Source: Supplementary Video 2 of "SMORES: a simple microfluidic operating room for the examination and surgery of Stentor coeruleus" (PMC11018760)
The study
The authors build a soft silicone (PDMS) microfluidic device in which a single Stentor coeruleus, a large free-living ciliate, is held in a small cage trap. Its ceiling can be lowered by hand-controlled pressure to compress the cell for imaging or surgery.

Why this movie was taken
It is the uncompressed condition, paired with another movie of a compressed cell, for measuring cell motility. One live cell is seen from above in transmitted light, with no fluorescent marker mentioned. The nested hexagonal lines are the trap, which has an outer cage wall and a confining ring on the ceiling inside it; which line is which is not labelled. The blue outline and green dot are computer overlays, most likely the detected cell outline and its centroid (the paper tracked centroids with OpenCV). Single panel; the printed clock runs from 0.0 to 179.5 s, about 0.6 s per frame. Scale bar 200 µm.

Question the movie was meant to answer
What do the position and shape of a cell in the uncompressed trap do over about 3 min?

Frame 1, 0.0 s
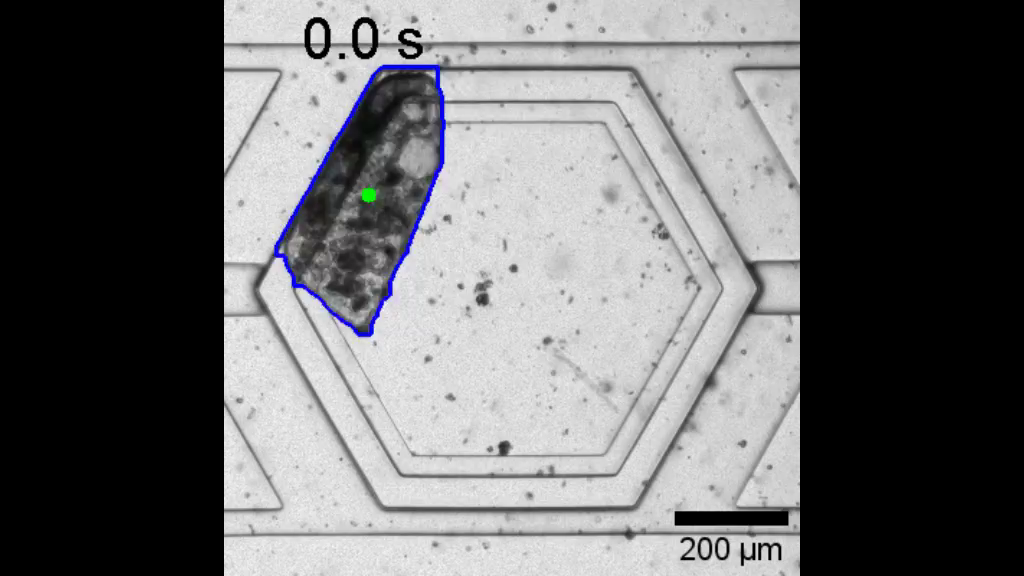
The system is one Stentor coeruleus, a giant single-celled ciliate. Rows of body cilia drive its swimming and crawling, while a band of larger oral membranelles around the front end steers and draws in food. Beneath the cortex, microtubule bundles and contractile myoneme fibres set its shape: slowly extended into a trumpet, or, in other recordings, shortened within milliseconds after a calcium rise. The cytoplasm holds food vacuoles, a beaded macronucleus and a contractile vacuole that expels water. With the ceiling raised, the experiment asks how freely this cell travels and changes shape when only the cage limits it.

At the start the cell is neither fully stretched nor balled up: it is roughly 470 µm long and 200 µm wide, broad at one end and tapering at the other. It lies along one cage wall, its flank flattened against that straight boundary, and its body crosses the inner lines, so those do not exclude it here. Dark inclusions, probably food vacuoles, crowd the cytoplasm. A clear round compartment near the broad end may be the contractile vacuole, which would fit that end being anterior and the tapered end the holdfast, but neither is certain. One still frame cannot show whether the cilia are moving it.

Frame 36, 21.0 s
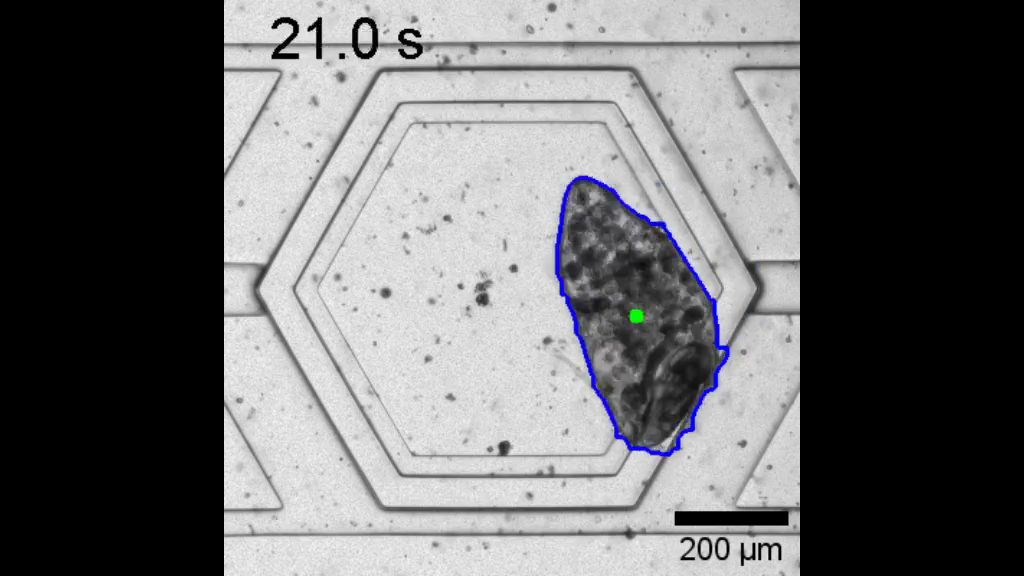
The Stentor alternates slow creeping along the walls, oral end first, with fast tail-first retreats. For 3.5 s it slides forward around one corner at about 75 µm/s. It then backs away: by 5 s the tapered end leads at 170 to 180 µm/s toward a side corner, where the tail folds against the walls and the body rounds to about 385 µm by 6 s. By 8 s the broad end has swung into that corner, and the centre moves only about 10 µm/s until 13 s. The cell then recrosses to the opposite corner, some 500 µm in 3.5 s and briefly over 300 µm/s, again tail first. A reversed power stroke of the body cilia probably drives both retreats, though beating is not resolved.

The coiled dark band at the broad end, beside the clear vacuole at 14 to 15 s, looks like the oral apparatus and trails during the crossing, which strengthens the anterior assignment. After the crossing the cell turns, and by 17.5 s that end presses into the opposite corner and creeps on at about 45 µm/s. The flexible cortex yields to the walls; the spacing of the frames cannot separate partial myoneme contraction from bending or tilting. The body moulds to the outermost line, supporting that as the cage wall.

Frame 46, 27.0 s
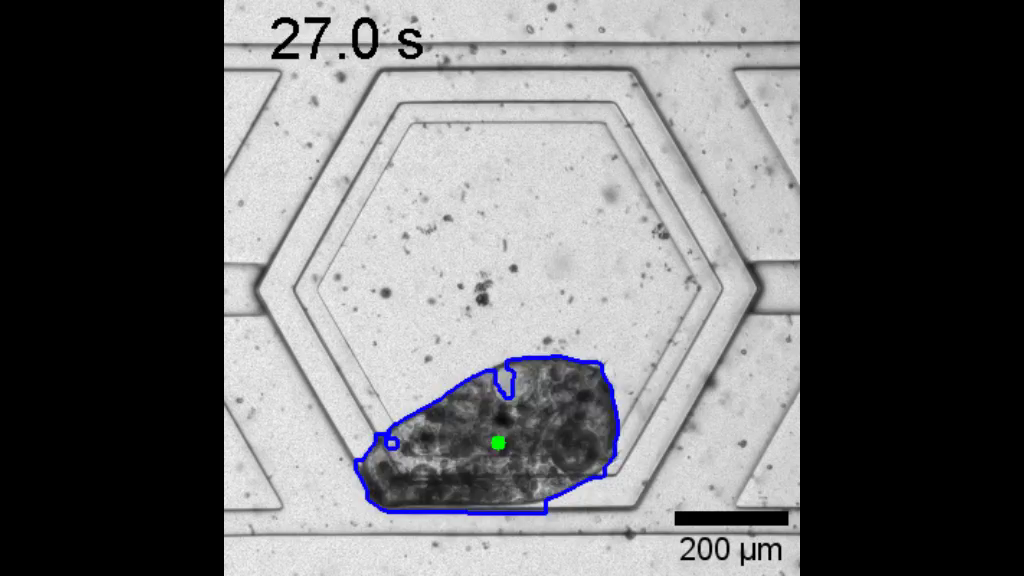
The Stentor is swimming backward again: the tapered end leads and the oral end trails, both into the wall by 22 s and along the cage from 25 to 27 s. In other ciliates a calcium rise reverses the power stroke of the cilia (PMC9946239), and probably something similar happens here, though no beating is resolved. The fringe on the broad end at 23 s looks like oral membranelles, strengthening that polarity.

On meeting the wall, the cell slows from about 240 to 100 µm/s and folds into a compact body roughly 310 µm across. Its tail swings round toward the adjacent wall, and by 25 s it is about 540 µm long, with a clear vacuole beside the oral end. In other recordings, re-extension after full contraction takes tens of seconds, so this two-second recovery suggests folding and unfolding more than myoneme contraction. The cell then slides along the cage at up to about 320 µm/s, so confinement redirects it without stopping it. The notches at 27 s are probably tracing errors.

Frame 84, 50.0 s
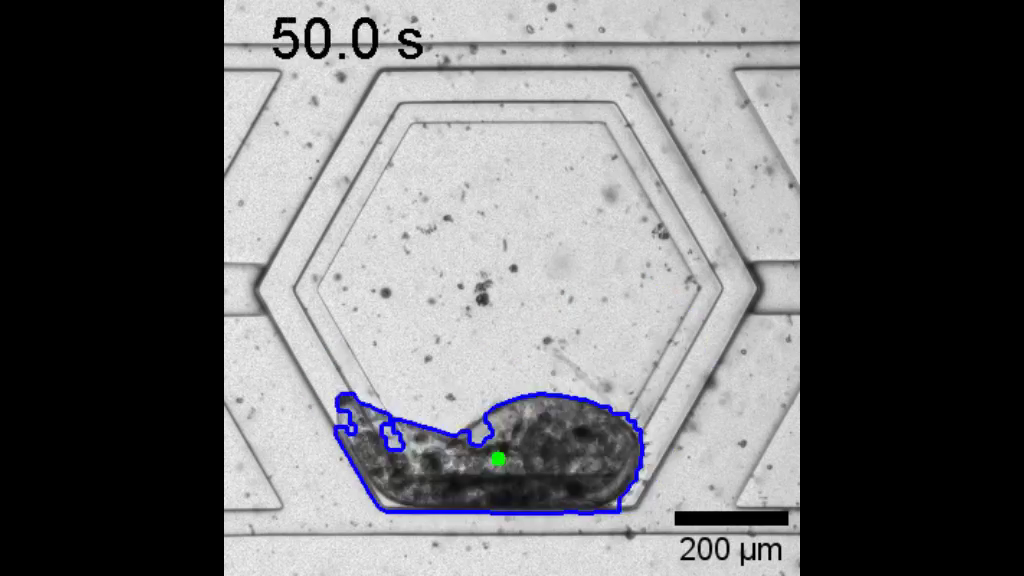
The Stentor switches repeatedly between forward wall-following and tail-first retreats. From 27 to 38.5 s its broad oral end leads into one wall and around to the next at about 50 to 70 µm/s, the tapered tail trailing, so the ciliary power stroke has probably returned to normal. From 39 to 42 s the cell recrosses the cage backward, about 430 µm at up to 190 µm/s, its tail folding into a lower corner. It then swings oral end first along the lower wall into the opposite corner by 44.5 s. From 45.5 s it retreats again at up to about 210 µm/s; the tail hooks, leads around the far lower corner and by 50 s lies along the wall ahead of the body. Repeated ciliary reversal would explain this, though neither beating nor calcium is seen.

The body stays soft throughout: it moulds into a faceted corner at 35 s, shortens to about 380 µm by 42 s and lengthens to about 510 µm by 46 s. The fringe on the rounded, trailing end at 49 to 50 s is probably oral membranelles. A sharp dark strip often forms where the body presses on the outer wall, so cytoplasm and oral structures probably fill a deeper gutter outside the ceiling ring, leaving the centre shallower even uncompressed.

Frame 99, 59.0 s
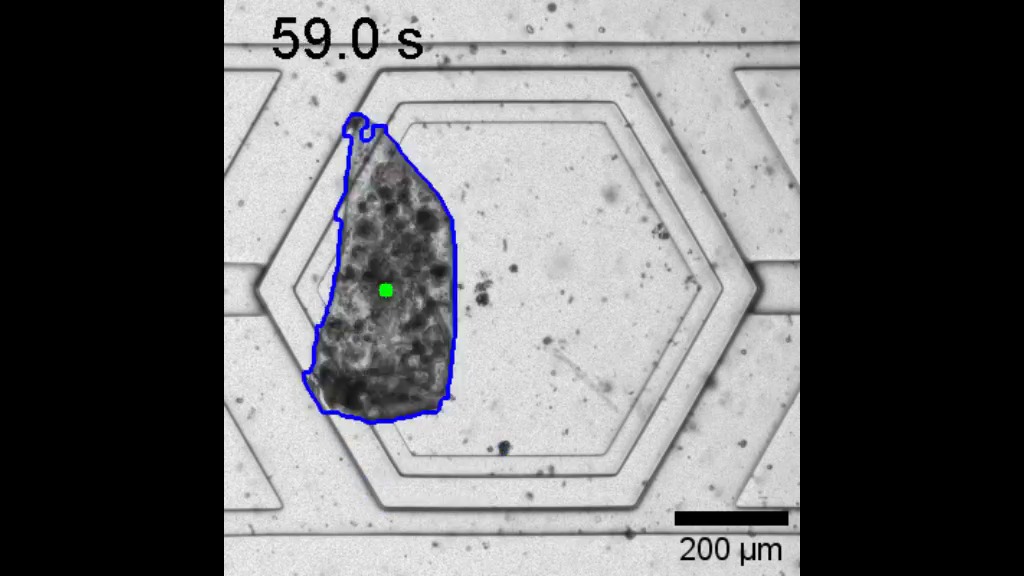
The Stentor finishes one retreat, pauses in the corner, then begins another. From 50 to 51.5 s its tapered tail still leads along the wall at about 140 µm/s, bending around the corner while the broad oral end trails. Its centre then drifts at only about 20 µm/s until 57 s, and from 53 to 56 s it creeps back toward the corner. Finally the cell leaves tail-first at about 135 µm/s. Bouts of ciliary reversal, separated by weak forward beating that presses the oral end into the corner, would explain this, although no beating is resolved.

While held there, the cell shortens from about 550 µm at 52 s to 420 µm by 56 s, then draws out to about 550 µm by 59 s. Such gradual shortening argues against an all-or-none myoneme contraction; pushing, tilting or partial contraction remain possible. The oral part of the body over the outer gutter stays much darker, which fits cytoplasm and oral structures packed into a deeper space. The side knob at 56 to 57.5 s is a stationary particle caught by the tracing.

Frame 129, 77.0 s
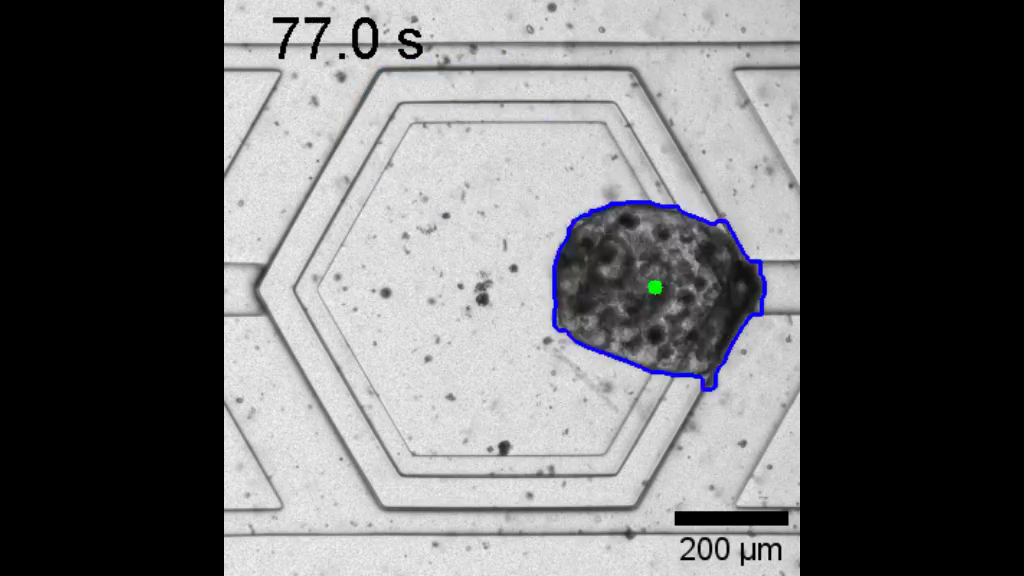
The Stentor repeats a bump, back off and turn cycle, resembling the avoiding reaction of other ciliates (PMC9946239). Its tail-first exit ends at the upper corner, where it rounds to about 400 µm by 60.5 s; it then swings round, so that by 62 s the coiled oral end faces ahead, and by 65 s that end is pressed against the far wall. From 65.5 to 68 s it recrosses about 450 µm backward, peaking near 300 µm/s, with the oral coil trailing and the tapered tail bent around the opposite corner. By 71 s the oral end fills this corner, so the cell has turned. Its centre then moves only about 14 µm/s until 74 s, before it recrosses tail-first at about 150 µm/s. Brief ciliary reversals between forward bouts would explain this, perhaps triggered by contact.

By 77 s the cell is compact, about 380 by 300 µm, its leading part wedged into the corner; folding or tilting could explain this without myoneme contraction. The outer gutter darkens the body mainly when bulky cytoplasm is packed into it: the part lying there at 68 s is pale, but the oral end filling it at 71 to 74 s is very dark.

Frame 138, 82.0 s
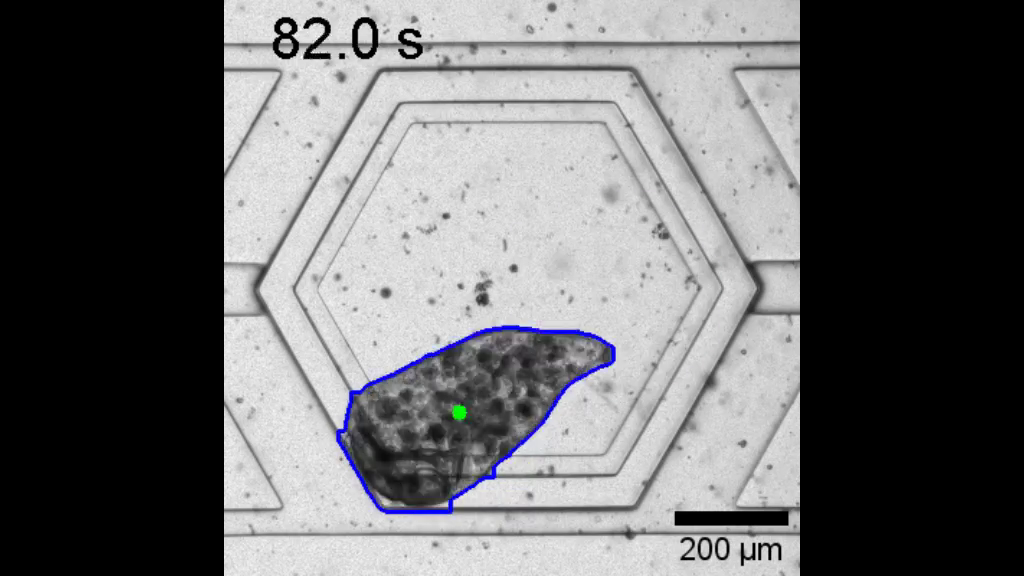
The Stentor goes through another bump-and-back-off cycle, this time with its oral end leading. From 77 to 79 s its compact body swings out of the side corner and lengthens from about 380 to 570 µm, the tapered tail emerging last. That confirms the tail was the part wedged there and that the exit is forward swimming. Regaining nearly 200 µm in 2 s again suggests unfolding rather than recovery from full contraction.

The cell covers about 420 µm in 3.5 s, starting near 80 µm/s and reaching about 175 µm/s mid-crossing, probably driven by body cilia. By 80.5 s its oral end is packed into a lower corner; its centre slows to about 40 µm/s and by 81.5 s the body has shortened to about 450 µm, as if propulsion still pressed it into the walls. By 82 s the oral end looks paler and less tightly packed, the tail reaches about 70 µm farther out, and the centre has shifted about 35 µm back. Contact may have triggered ciliary reversal, but re-extension alone could contribute.

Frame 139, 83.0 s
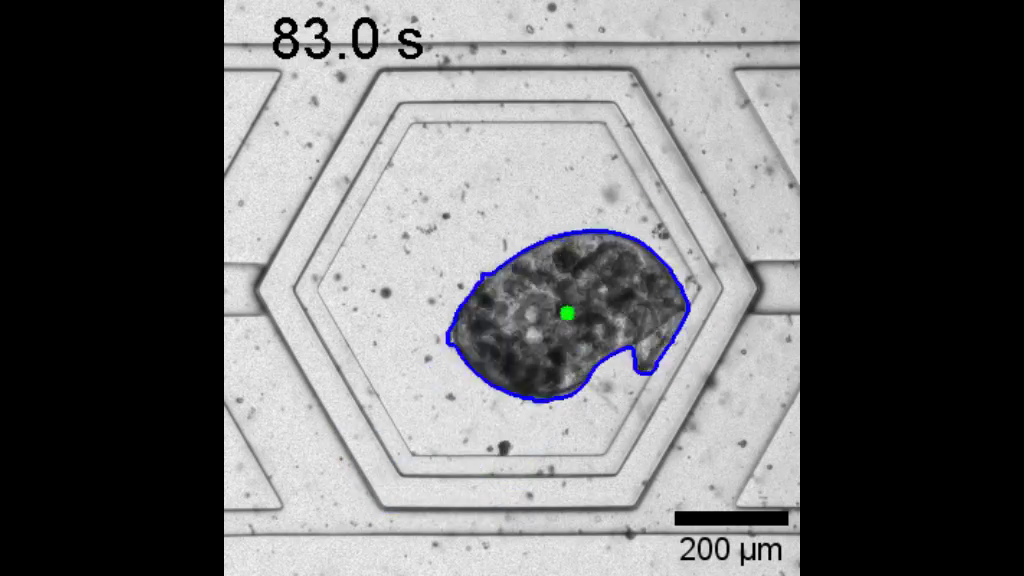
The Stentor abandons the corner and apparently swims backward into the middle of the cage, which strengthens ciliary reversal as the reason its centre had begun to withdraw at 82 s. Its centre moves about 260 µm in 1 s, in the direction the tail was pointing, so re-extension alone cannot explain the retreat. The body cilia probably drive it, although their beating is unresolved.

The body also becomes shorter and rounder, from about 500 to 430 µm end to end and about 250 µm across, while the tapered tail bends sharply to one side, near the innermost line. The tail may be folding as it meets that step, or the whole cell may be turning. In other work, calcium can drive both myoneme shortening and ciliary reversal, so partial contraction is possible, but the cell is far from a contracted ball. Its inclusions now look crowded and dark even in the centre, so a compact posture can darken the cell without the outer gutter. The oral band is not clear enough to confirm which end trails.

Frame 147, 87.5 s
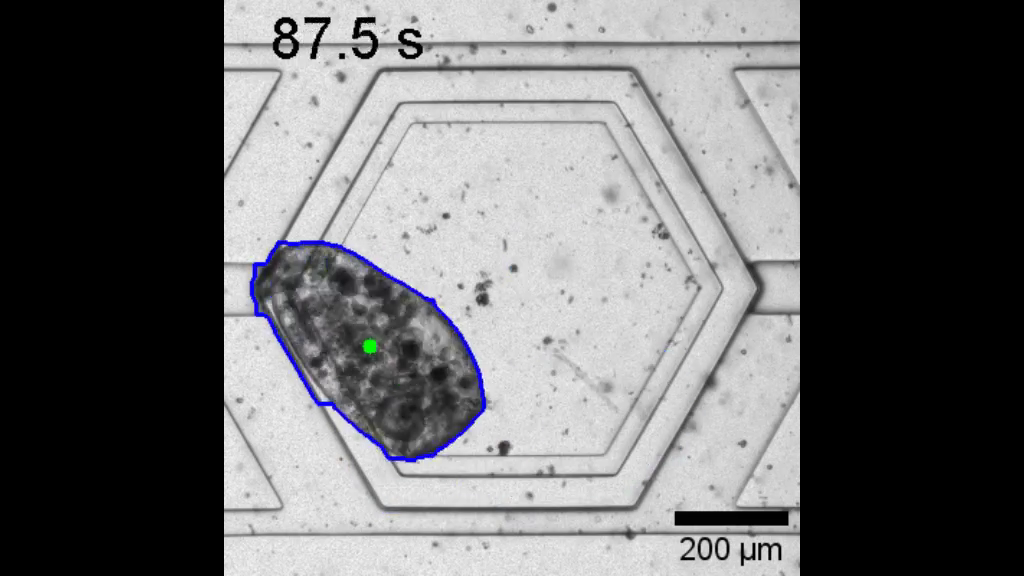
The Stentor is reversing along nearly half the cage, with its flexible tail turning each corner first and the body following. The coiled oral band, recognisable at the rear by 83.5 s and clear at 86 to 87 s, confirms what was uncertain at 83 s: this is backward swimming. It implies that the body cilia keep a reversed power stroke for several seconds, perhaps under raised calcium, though neither is seen.

On reaching the side corner, the cell rounds to about 380 µm with its tail folded along the next wall. It slows to around 100 µm/s, then unfolds to some 560 to 580 µm by 86 to 87 s and accelerates to nearly 280 µm/s. The pale compartment beside the oral band is probably the contractile vacuole.

By 87.5 s the tail has jammed into the opposite corner. The body shortens to about 460 µm as its rear catches up, so folding under its own thrust explains this better than full myoneme contraction.

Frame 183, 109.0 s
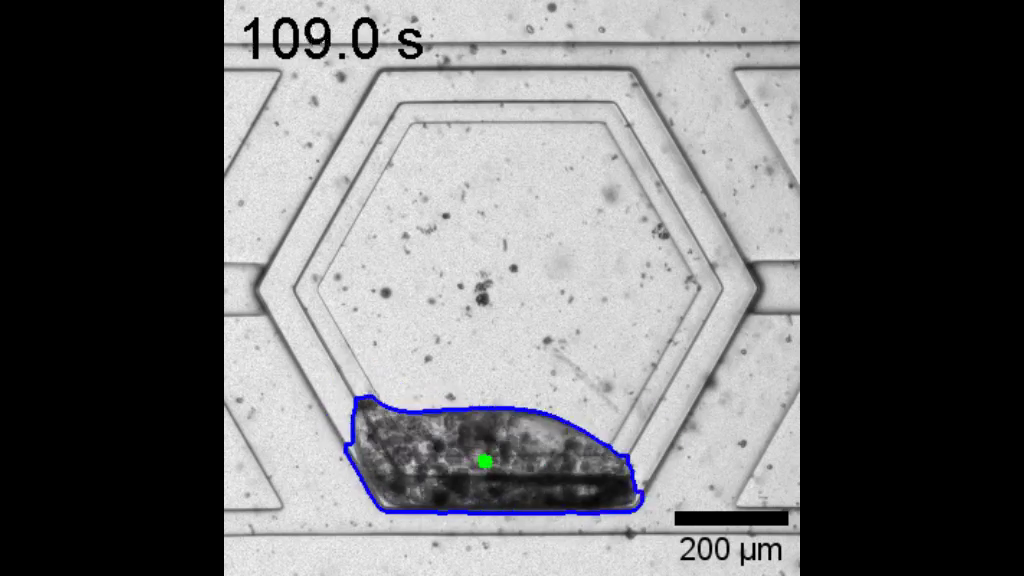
The Stentor ends its backward run and returns to slow, forward wall-following, but only after more than 10 s of turning in the side corner. With the tail jammed ahead of it, the body bunches to about 350 µm by 89.5 s, the most compact it has been; the tail then slips out along the next wall and by 93 s the cell is again about 525 µm long. Until 102 s its centre mostly moves at under 40 µm/s and is almost still from 98 to 100 s, while the tail swings across the open cage and the blunt oral end, marked by dark bands, creeps around the corner along the other wall. The cell then slides around the next corner blunt end first at roughly 50 to 70 µm/s, matching its forward leg at 27 to 38.5 s, and lengthens to about 540 µm.

A pale compartment, probably the contractile vacuole, lies toward the leading half at 109 s, supporting that polarity. Body cilia have probably resumed their normal power stroke, pressing the front into the gutter, where packed cytoplasm looks very dark. Recovery from the bunched shape in about 3.5 s and the long, gradual pivot fit a soft body pushed by weak propulsion better than full myoneme contraction, though partial contraction is possible.

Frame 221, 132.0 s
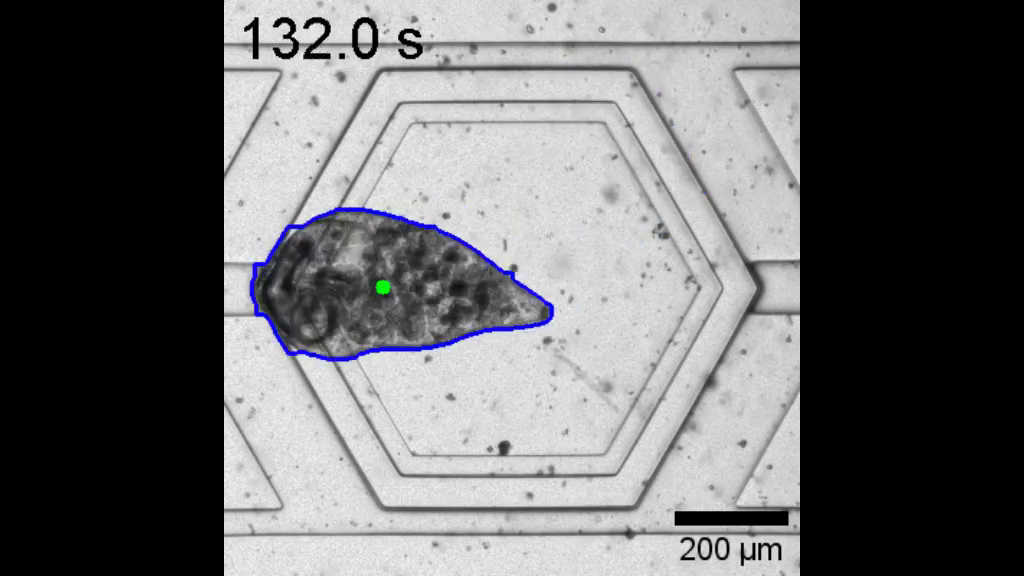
The Stentor continues mostly forward wall-following, broken by three tail-first retreats. From 110.5 to 112 s its centre backs up about 170 µm along the wall. The cell then advances at about 65 to 105 µm/s around the next corners until 121 s, backs off about 130 µm from 122 to 123 s, and presses its oral end into an upper corner from 126 to 128.5 s, its centre slowing to about 20 µm/s. Brief ciliary reversals could explain the retreats, though no beating is resolved.

The cell is mostly about 500 to 585 µm long until it jams in that corner at about 395 µm, so crowding against the walls fits better than full myoneme contraction.

The third retreat frees it: from 128.5 to 130 s it backs out into the open cage at up to 270 µm/s, lengthening to about 540 µm, tail leading and oral coil trailing, until the tail reaches the lower wall. It then turns and swims forward at up to about 240 µm/s, so that by 132 s the coiled oral band fills the opposite side corner. This back-off, turn and advance again resembles an avoiding reaction.

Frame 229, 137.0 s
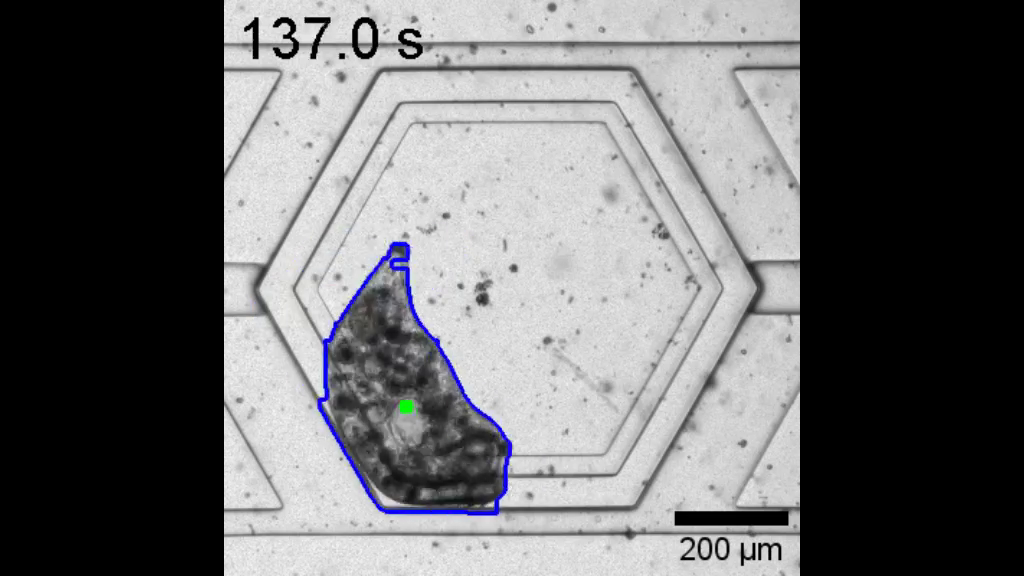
The Stentor escapes the side corner without backing off, turning by forward creep along the wall. Its oral end bends into the adjacent wall by 132.5 s and spreads along it while the tail swings inward, and by 134 s the cell has shortened from about 530 to 420 µm. Its centre then moves at only about 25 µm/s, which fits forward ciliary thrust spent on bending a soft body; no beating is resolved.

As the body lines up with the wall, the cell speeds up to about 50 µm/s, then 75 to 95 µm/s, and regains about 510 µm by 136 s. By 137 s its front has rounded the next corner with the tail trailing. The gradual shortening and quick recovery again favour bending over full myoneme contraction.

The pale compartment stays beside the oral band with no clear collapse, so no discharge is seen. The tail tip swings freely through the open cage, so the holdfast is not anchoring the turn.

